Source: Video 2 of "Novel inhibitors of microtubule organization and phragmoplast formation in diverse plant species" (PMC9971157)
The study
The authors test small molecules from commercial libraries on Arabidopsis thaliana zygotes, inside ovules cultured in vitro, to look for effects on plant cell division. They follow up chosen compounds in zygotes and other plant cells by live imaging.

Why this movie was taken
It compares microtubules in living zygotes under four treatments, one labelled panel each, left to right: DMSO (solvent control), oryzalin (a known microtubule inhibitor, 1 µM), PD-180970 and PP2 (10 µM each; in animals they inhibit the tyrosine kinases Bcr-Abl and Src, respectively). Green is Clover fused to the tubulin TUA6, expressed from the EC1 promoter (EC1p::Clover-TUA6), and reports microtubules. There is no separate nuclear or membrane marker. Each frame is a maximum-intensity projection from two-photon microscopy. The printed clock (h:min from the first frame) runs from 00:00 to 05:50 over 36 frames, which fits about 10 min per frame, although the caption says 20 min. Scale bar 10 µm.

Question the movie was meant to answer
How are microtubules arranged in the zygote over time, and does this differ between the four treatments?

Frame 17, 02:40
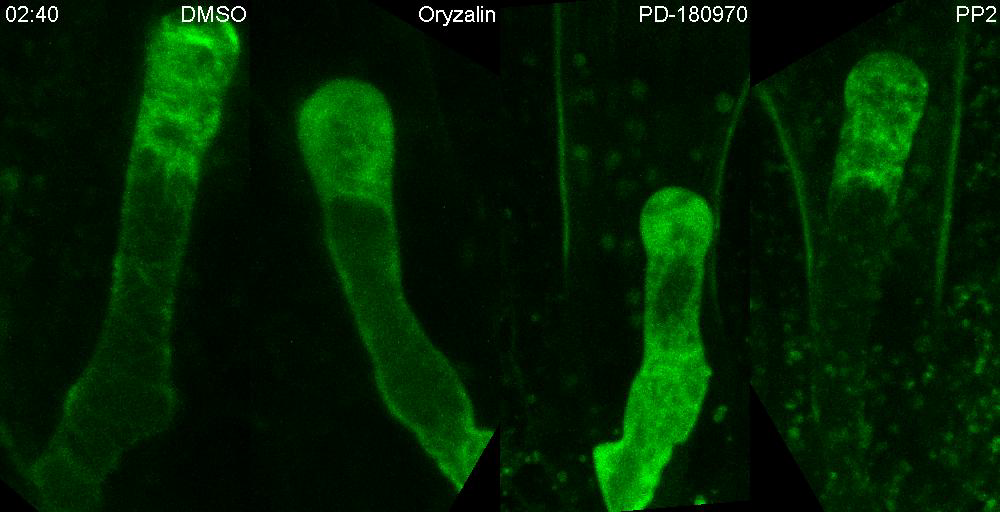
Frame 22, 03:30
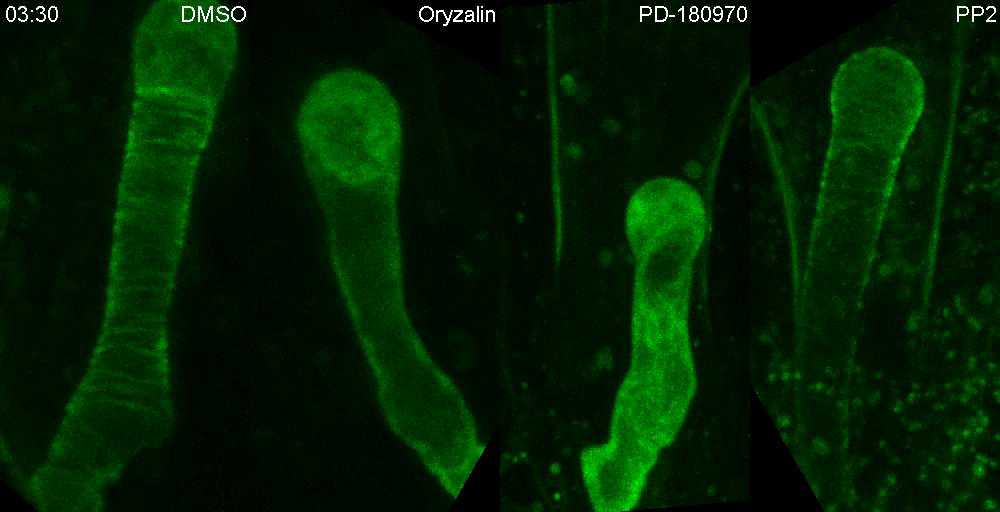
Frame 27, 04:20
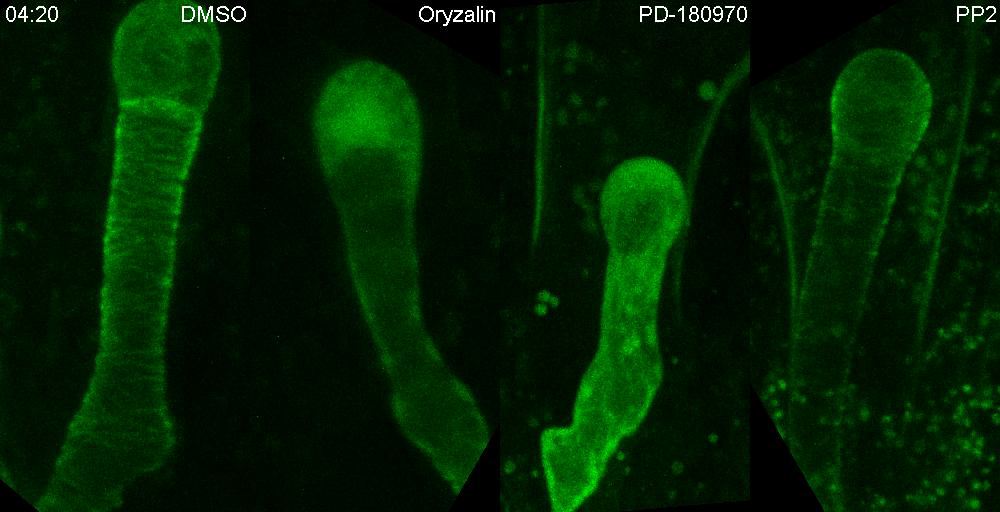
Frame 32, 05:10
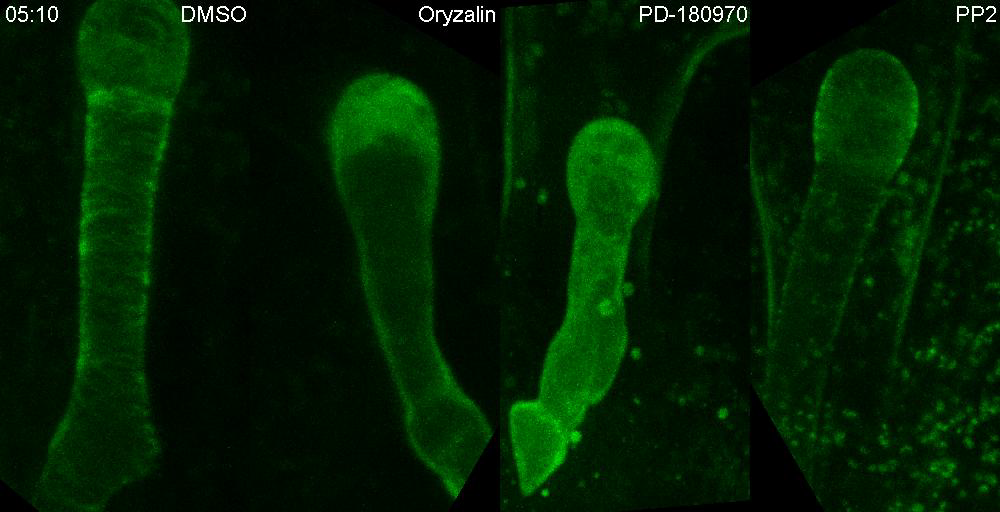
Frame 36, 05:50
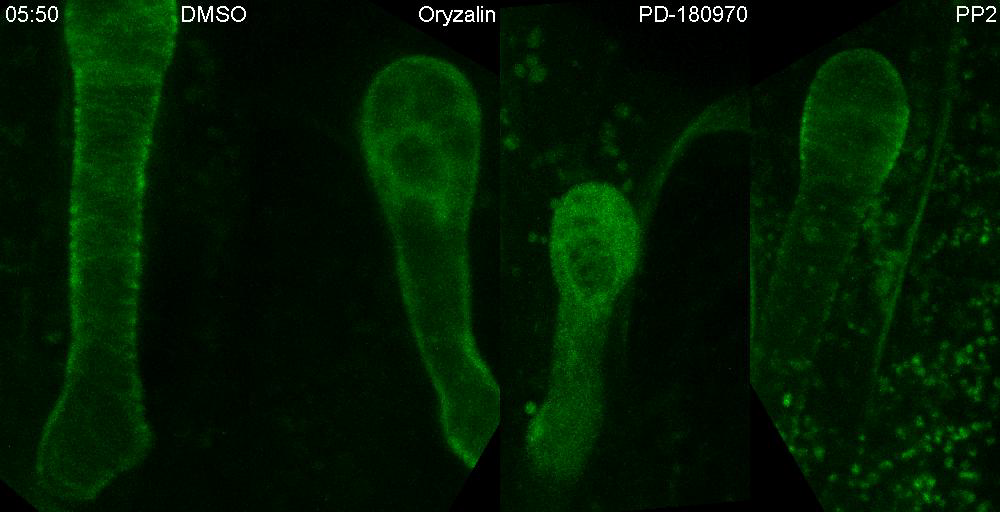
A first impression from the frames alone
Oryzalin zygote appears to enter mitosis, stay there and leave it with no spindle, re-forming one round nucleus. Seen: a paler round apical compartment ringed by cytoplasm is clear from 03:50 to 04:10. At 04:20 it is replaced by the brightest diffuse tubulin in the cell, the apical mass persists to about 05:10, and a single round compartment appears at 05:30, farther from the tip. No filaments, spindle or wall are seen. Known: tubulin enters the nuclear region after envelope breakdown, and cells without spindles can delay and then slip out of mitosis. Inference: the diffuse tubulin reports envelope breakdown and re-formation, timing a mitotic delay of about 70 min by the clock, or twice that if the caption's interval is right. A focal shift could mimic part of this.

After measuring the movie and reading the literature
Oryzalin zygote lingers in mitosis, exits with one nucleus
With its microtubules removed by oryzalin, one plant zygote appears to open its nucleus, stay in mitosis without a spindle for several frames, and then rebuild one undivided nucleus, an outcome the paper already shows with chromosome markers.

Two tests that this claim needs cannot be run here: the Video 2 cell carries no nuclear or envelope marker, and nothing in these movies tests a checkpoint. What follows rests on one oryzalin zygote with tubulin, one with histone, and six BY-2 cells.

Seen: for frames 20-26 the oryzalin zygote's apex holds a pale round zone ringed by brighter cytoplasm. Between frames 26 and 27 it fills: centre/edge rises from 0.85 to 1.35 and the axial peak from 1.8 to 2.45 times the cell mean. Summed fluorescence hardly changes (2194 to 2145 thousand), so this is redistribution, not gain or focus. The mass drifts tipward, holds through frame 32 and fades in frame 33. In frame 34 one ringed compartment appears farther from the tip, with a vacuole-like space above. No spindle or wall is visible.

Envelope breakdown is inferred, with good support. In Video 1 the one oryzalin zygote's chromatin condenses from about 345 to 88-140 pixels for ten frames, about 100 min, then re-expands as one nucleus; the DMSO zygote is condensed for two frames before anaphase. In Video 3, six of six oryzalin BY-2 cells show a tubulin-high, histone-low state followed by return of the histone signal.

The delay is less secure than the outcome. In BY-2 those runs last 13-26 frames, with one broken and one truncated, while the one cleanly timed DMSO division gives 14, so lengthening is modest or absent in some cells. In Video 2 the phase lasts 6-8 intervals: 60-80 min by the printed clock, 120-160 min by the caption, which Fig 1H and 1K support. Zygote lengthening rests on single cells.

Little is new. The paper states that oryzalin zygotes end with one decondensed nucleus, shows condensation in Fig 1E, prints the BY-2 tubulin sequence in Fig S1B and enlarged root nuclei in Fig S2. Fig 1I skips the diffuse phase, and I found no stated duration. Mitosis without nuclear division under continuous stress in Arabidopsis is restated in PMC12526889.

The less described feature is position: after spindle-less exit the nucleus lies farther from the tip in three of three zygotes judged (two oryzalin, one PD-180970), but not in the one PP2 zygote. It partly returns in one, the other PD-180970 zygote could not be scored, the figures already display it, and its cause is untested.

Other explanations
1. Focal shift or nucleus leaving the volume (about 3%). For: stage jumps in frames 33-36 (frame difference 7-10). Against: constant summed signal at the switch, and a mass that persists 6-7 frames with smooth drift. 
2. Vacuole rearrangement or streaming packing cytoplasm into the tip (about 5% as whole cause). For: the basal dark front advances in frames 27-33 and a vacuole-like space takes the tip in frame 34, so it adds to the picture. Against: it does not predict the loss of the nuclear void in one frame, nor the Video 1 and Video 3 sequences. 
3. Gain or bleaching: rejected. 
4. Dying cell: unlikely; an ordered compartment returns, and the Video 1 nucleus persists for hours.

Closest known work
Nearest is the source itself, PMC9971157 (opened): same outcome with chromatin markers in zygotes and tubulin plus centromere in BY-2. Left as new: only the tubulin view of the diffuse phase in a zygote, and a rough duration. 
PMC12526889 (opened): says continuous stress inactivates the Arabidopsis checkpoint, giving mitosis without nuclear division and polyploid cells, citing Komaki and Schnittger 2017 (not opened). Same outcome, not zygotes. 
PMC6433463 (opened): moss; Mad2 at kinetochores clearer in oryzalin; polyploidy after kinetochore depletion. Different cell and cause. 
PMC2728542 (abstract; opened in a check, searched words not found): Arabidopsis checkpoint proteins move to unattached kinetochores after spindle defects. 
PMC9072379 (opened): actin-dependent spindle movement in moss. Loosely related to the drift. 
PMC10739889 (opened): normal zygote has apical nucleus and basal vacuole; similar imaging every 20 min. 
PMC5371999 (opened): lists checkpoint proteins as conserved in land plants.

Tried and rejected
- Focus, gain, saturation, bleaching, duplicates: rejected as causes. 
- First Video 1 segmentation was contaminated by other bright areas; replaced by local tracking, still noisy at oryzalin frame 14 and PD frames 22-23, and following single sisters in DMSO after frame 18. 
- Video 2 PD-180970 zygote: paler zone in frames 18-36, no clear diffuse phase; neither repeat nor refutation. 
- BY-2 DMSO control: only one division is cleanly timed; the threshold failed for cell 5 (ratio above it almost throughout), and runs after about frame 35 are lost tracking because the filament leaves the field. 
- BY-2 PD-180970: 2 of 4 cells show long runs (8 + 17 and 17 frames); the other two only short ones. 
- Video 9 holds only DMSO and PP2.

